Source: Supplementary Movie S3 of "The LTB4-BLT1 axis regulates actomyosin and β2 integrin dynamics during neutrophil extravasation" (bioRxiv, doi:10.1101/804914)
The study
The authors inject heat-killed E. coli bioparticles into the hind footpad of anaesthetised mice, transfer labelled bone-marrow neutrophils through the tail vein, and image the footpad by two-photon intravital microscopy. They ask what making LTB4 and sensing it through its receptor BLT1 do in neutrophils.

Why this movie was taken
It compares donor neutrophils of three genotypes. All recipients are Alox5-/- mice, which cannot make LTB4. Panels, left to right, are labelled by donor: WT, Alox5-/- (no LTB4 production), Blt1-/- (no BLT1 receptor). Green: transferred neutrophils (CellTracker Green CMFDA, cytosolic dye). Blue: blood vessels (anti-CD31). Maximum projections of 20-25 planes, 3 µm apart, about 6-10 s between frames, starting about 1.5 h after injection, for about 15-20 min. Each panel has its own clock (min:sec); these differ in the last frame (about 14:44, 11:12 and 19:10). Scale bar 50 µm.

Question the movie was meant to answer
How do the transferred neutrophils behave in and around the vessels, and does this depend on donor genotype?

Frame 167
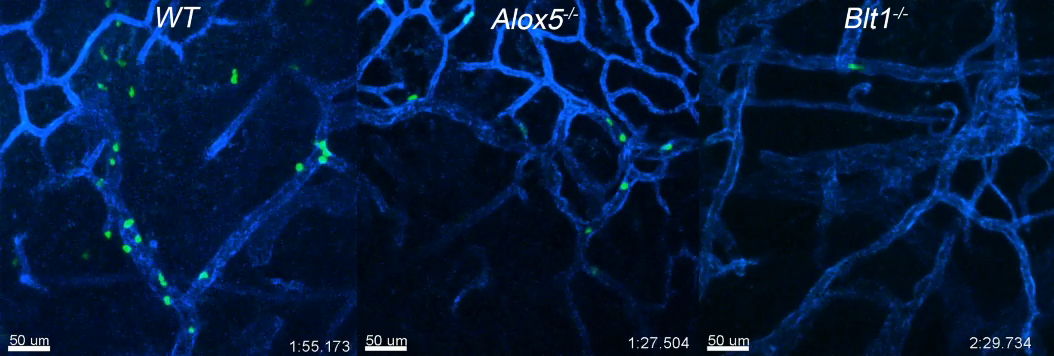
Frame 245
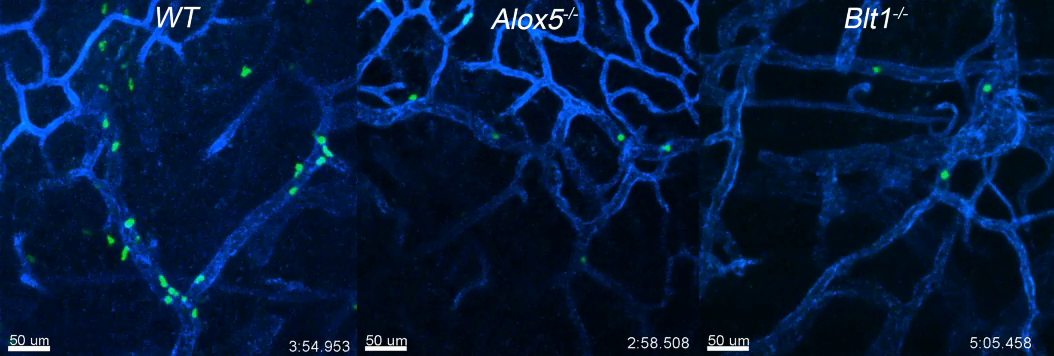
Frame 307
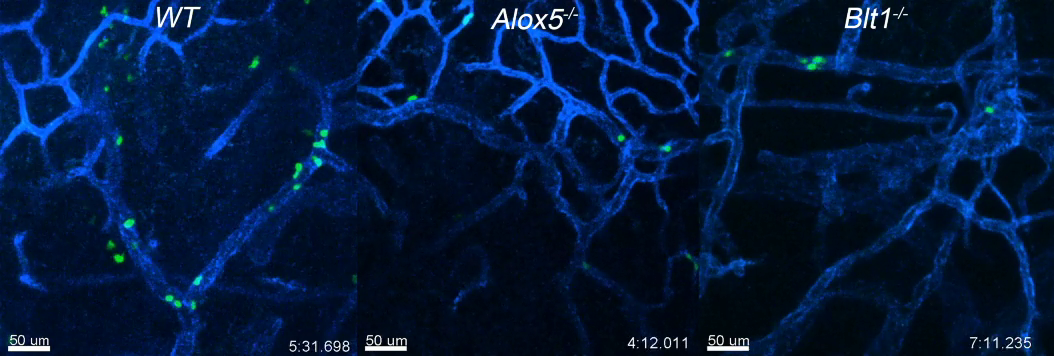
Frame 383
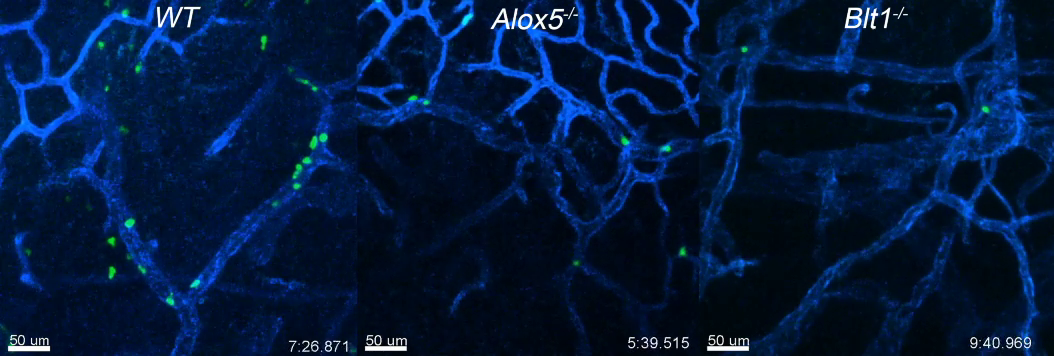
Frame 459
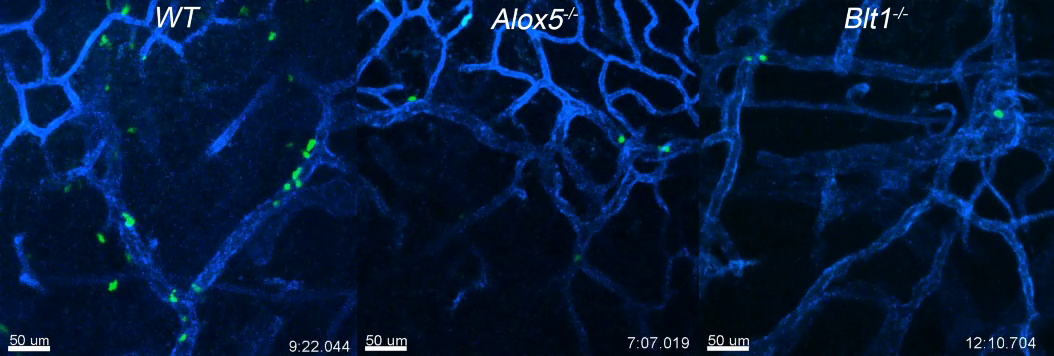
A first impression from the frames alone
WT neutrophils stop one by one at one branch point, then shift out across one stretch of wall and stay together. Frames: newcomers lodge singly beside earlier cells (0:32-1:22). From about 5:31 the group moves beyond the CD31-marked edge, and by 14:44 the upper members lie wholly outside, still close together. A neighbour lets go and rolls away at about 9:08. Established: neutrophils can exit in succession at hotspots. Inference: one local exit portal, or early leavers modifying the wall or releasing LTB4, could explain the order. Nothing comparable is seen in the mutant fields, but each is one field with different vessels.

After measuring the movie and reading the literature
Two neighbouring white cells leave one venule junction
At one vessel junction in an inflamed mouse foot, three white blood cells lodged one after another; two of the three crossed the same side of the wall about 20 micrometres and roughly a minute apart and came together outside, while the third let go and rolled away, and chance cannot be excluded as the reason they left so close together.

The movie does not establish a shared exit site. Over the WT panel, five tracked exits were no more clustered than random wall points (p=0.56), and neither were exits in two panels of Movie S4 (p=0.79 and 0.21; four or five exits each, so power is low). Taking only the pair in question, some two exits would lie that close by chance in 13-20% of placements. Requiring closeness in time as well gives 3.8%, with limits chosen after the event. Optical sections and labels for basement membrane, pericytes and mast cells are needed and are not in this file.

What is seen is narrower than the first reader wrote. Two neutrophils already lie on the left wall at time zero. Three more lodge singly at one junction at about 0:33, 0:46-0:52 and 1:22. Two of those three, C and D, reach the left wall between about 5:30 and 7:50 and lie at its outer edge by 8:35. The CD31 signal beneath them drops to that under neutrophils far from vessels, and the field does not drift. Their crossing points are 16-22 um apart. They converge outside, part a little and touch again. The third, B, stays inside, lets go at about 9:09 and rolls away. A cell present from the start probably left earlier near C's point, but it was hidden behind B for two minutes.

Similar scenes appear by eye in two of four other movies opened: cells pairing outside a junction in S2, and serial exit of Alox5-/- donors in an LTB4-competent host in S4. The mutant panels had too few long tracks for their lack of exits to count.

The source paper shows this very field in Fig 1D, with arrowheads beside this junction. Its Fig S3 already draws the proposed mechanism, in which a leaving neutrophil releases LTB4 and a neighbour follows, and Fig 5 gives population support from co-injection. The material read does not plot exit positions. Successive exit at hotspots is published, with at least three cells per site and with guidance by mast cells.

A locally permissive wall is about 50% likely and independent exit about 40%. LTB4 from early leavers is untested here; B's departure, and the near-simultaneous movement of C and D, give it no support. The events are real, the number is two, and the phenomenon is already known.

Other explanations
1) Independent exit: cells are caught at the junction by flow or geometry and each leaves on its own. For: no clustering in 3 of 3 fields; spatial closeness 13-20% by chance. Against: the two exits are also close in time. About 40%.
2) First leavers alter the wall or release LTB4 that draws followers; this is the paper's own model, drawn in Fig S3B-C. For: Alox5-/- cells co-injected with WT arrest and leave, but not with MK886-treated WT (Fig 5B), in other animals. Against here: B, nearest to the leavers, rolls off; C and D move almost together. No LTB4 readout. About 8%.
3) Projection artefact: about 2%. For: maximum projections only. Against: blue under both cells falls to tissue level; no drift.

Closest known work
Nearest, opened in passages: PMC6456621, two-photon cremaster; hotspot = at least three continuous neutrophils through one site; reuse of earlier cells' sites; 1-2 hotspots per 100 um. Same: neighbours leaving locally in succession. Differs: footpad, transferred cells, bioparticles, only two watched exits ~16-22 um apart. What is left as new: nothing beyond one weaker example in another tissue.
PMC9672103 (opened in passages): abluminal movement to mast-cell-linked hotspots, commonly >3 consecutive cells, ~2 per 300 um; mast cells are not labelled here.
PMC3448630 (opened in passages): low-expression basement membrane regions and pericyte gaps; not visible here.
PMC9827561, PMC8437435, PMC10503216: abstracts in searches only, endothelial determinants of hotspots.

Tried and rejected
Went against the finding: field-wide clustering of exits in three panels (p=0.56, 0.79, 0.21); chance closeness of the C-D pair 13-20%; B rolls away; two wall points 16-22 um apart, not one portal. Drift and repeated frames rejected as causes. Mutant absence not usable: 8, 2 and 9 long tracks against 65. Donor-made LTB4 as needed for serial exit: Alox5-/- donors leave serially in S4, but that host makes LTB4, so this does not test LTB4 itself. Tracker limits: short or merged tracks are missed, so exit counts are minima.

